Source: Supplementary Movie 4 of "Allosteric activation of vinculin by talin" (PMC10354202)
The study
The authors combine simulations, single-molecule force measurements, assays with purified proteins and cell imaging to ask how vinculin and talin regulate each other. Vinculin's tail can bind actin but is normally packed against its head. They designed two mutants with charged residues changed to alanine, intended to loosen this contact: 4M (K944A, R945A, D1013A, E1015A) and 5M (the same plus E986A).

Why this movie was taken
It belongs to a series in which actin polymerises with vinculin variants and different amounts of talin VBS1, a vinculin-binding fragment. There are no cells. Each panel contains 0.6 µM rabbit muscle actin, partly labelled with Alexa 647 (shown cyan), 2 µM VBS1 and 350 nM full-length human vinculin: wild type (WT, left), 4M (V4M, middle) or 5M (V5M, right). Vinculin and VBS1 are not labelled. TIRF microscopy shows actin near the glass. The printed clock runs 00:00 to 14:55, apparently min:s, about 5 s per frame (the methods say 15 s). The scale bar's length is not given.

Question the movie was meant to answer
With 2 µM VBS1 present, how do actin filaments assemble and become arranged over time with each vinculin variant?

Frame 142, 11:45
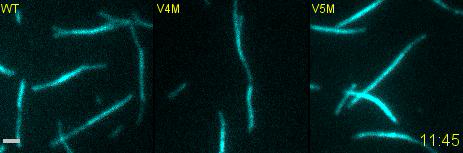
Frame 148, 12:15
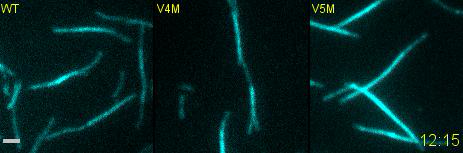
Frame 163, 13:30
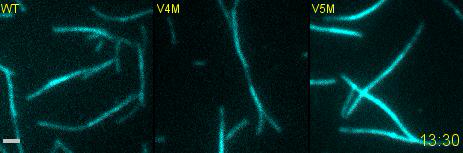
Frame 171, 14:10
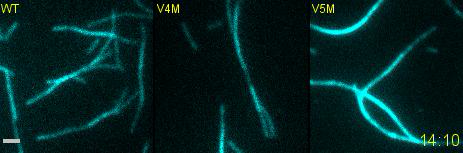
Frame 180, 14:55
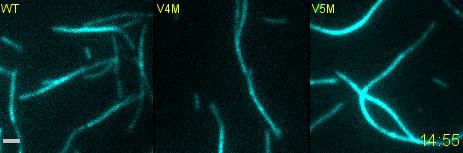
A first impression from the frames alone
Zippering may supply the work that bends V5M actin into a closed loop. Seen: at 13:35 the rod's lower end and the pinned filament's tip are separate and fairly straight. By 13:45 they run into one another, and by 14:00 the new side is strongly curved and brighter near the junction than the dim ends that met. The shape lasts to 14:55, while the two outer arms still swing. Inference: the two ends may have overlapped by several tenths of a scale bar or more, so that adhesion gained along the overlap paid for bending. That would make the loop a force gauge: its stable curvature sets a lower bound on binding energy per length. Adhesion of the curved side to the glass could also hold the shape, and saturation limits brightness readings.

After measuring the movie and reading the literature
Two actin bundle tips zip into a loop
In a cell-free mix of actin, mutant vinculin and a talin fragment, two bundle ends touched, zipped side by side along most of one end's free length and stayed bent as a side of a closed loop (one event), but the bend looks too cheap, and too constrained by its ends, to measure the binding strength.

The tests that would make this loop a force gauge cannot be run here (raw unsaturated intensities, altered passivation), and several measurements count against that reading. The closure itself is real, as one event.

At frame 164 the lower tail of a long rod and the tip of a pinned filament are apart; at 165 they cross; at 166 they form one smooth side lasting to the end. The first reader missed that a third thin strand joined the tail at 163-164, adding about one filament's brightness.

Overlap is supported. Tail and pinned arm measured about 105 px together; the joined side is 88 px, later 80. The 17 px lost at frame 166 equals the bright stretch, from 58 px to the former tip at 75. The unpaired arm keeps its brightness. Later the bright stretch exceeds lost contour by 4-6 px, perhaps through growth. Overlap brightness, about 1100-1200, falls short of the roughly 1530 expected, but peaks are clipped.

Zippering therefore very probably made the bend. That its curvature measures cohesion is doubtful. The overlap takes up most or all of the tail, so zipping may simply have run out of filament; two corners fix the shape; and the free arm arched to about half the final bending in frame 160. With an inferred 2 um bar and textbook stiffness I get 2-3 kT per filament, a floor near 2-4 kT/um if about four bend independently. Coupling could raise it. The loop side moves only 0.2-0.4 px, so surface or stiff coupling may help hold it.

Vinculin as the cause is inferred: it is unlabelled. Methylcellulose can bundle actin and is present. Fig. 5C shows little bundling without vinculin, yet Movie 1 has some bright merged-looking stretches that I did not follow.

No independent loop was established in four other movies viewed as sampled frames; Movie 5's V5M panel is the same recording. Three lateral mergers were seen in this panel, one with overlap measured. WT in Movie 3 appears to do similar things, so nothing here is specific to 5M.

The source paper quantifies bundled fraction and, in what I read, not zippering. The group's earlier paper already reports fast vinculin/VBS1 zippering and bent bundles, and axon zippers have served as adhesion gauges. What remains is one well-matched example of a known process.

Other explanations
1. Adhesion or confinement at the glass. As a contributor to stability about 35%; as sole cause of the bend about 5%. For: loop side sd 0.2-0.4 px against about 2.5 px estimated for loosely coupled filaments (inference); top-left arc sd 0.11 px. Against as cause: the arm moved about 2 px just before zipping, and the glass is PEG-coated. The deciding test (other passivation, suspended filaments) cannot be run here.
2. Crowding by 0.4% methylcellulose as main attraction, about 15%; as a helper, likely. For: it bundles about 10 uM actin from 0.2-0.3%; the buffer has 0.4%; Movie 1 has some bright merged-looking stretches. Against: Fig. 5C shows very little bundled actin without vinculin, and the authors' Movie 1 legend says filaments collide without fusing. I did not test this.
3. End-to-end annealing without overlap, about 3%: contour was lost and matches a bright stretch.
4. Out-of-plane crossing or focus change, under 3%: persists 15 frames with unpaired-arm brightness unchanged.
5. Growth alone, under 3% for closure: the contour shortened within 5-10 s. Growth may explain the later advance of the bright end.

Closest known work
PMC7682986 (opened), nearest: same group and assay, VBS1-activated wild-type vinculin; zippering at 38 +/- 17 um/min, angles above 60 degrees, crosslinks able to break filaments, bundles buckled beyond 0.2 /um for up to 9 filaments. Left as new: one 5M tip-to-tip closure with lost contour matched to overlap. Its figures and videos were not viewed, so a similar loop there is not excluded.
PMC5478281 (opened): zippers as an adhesion gauge in axons (median 102 pN), using tension rather than bending; it restricted measurements to mobile zippers because entangled ones may be static without equilibrium, which applies here.
PMC8319318 (opened, key words): anillin-driven constriction of actin rings, with overlap maximised (abstract) and bending as a limit.
PMC6432226 (opened): review of bundle energetics, including bending against attraction and overlap maximisation.
PMC2443286 (opened): methylcellulose bundles actin.
Leads only, not opened: Lau 2009 and Hilitski 2015, cited in checks.

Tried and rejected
Intensity additivity in the overlap: reading fell below expectation with clipped peaks, so it neither supports nor refutes. Upper-arm curvature comparison: tip detection unreliable. Pinned-arm traces 152, 153 and 165: jumped to another filament. Movie 5 V5M as replicate: same recording. Top-left arc overlap: bundles leave the field, not measured. Not run: systematic loop count in other panels, persistence of crossings in Movie 1; not possible here: raw data, altered passivation. Literature searches found no actin loop used as a bending gauge in returned titles and openings, which does not show absence.

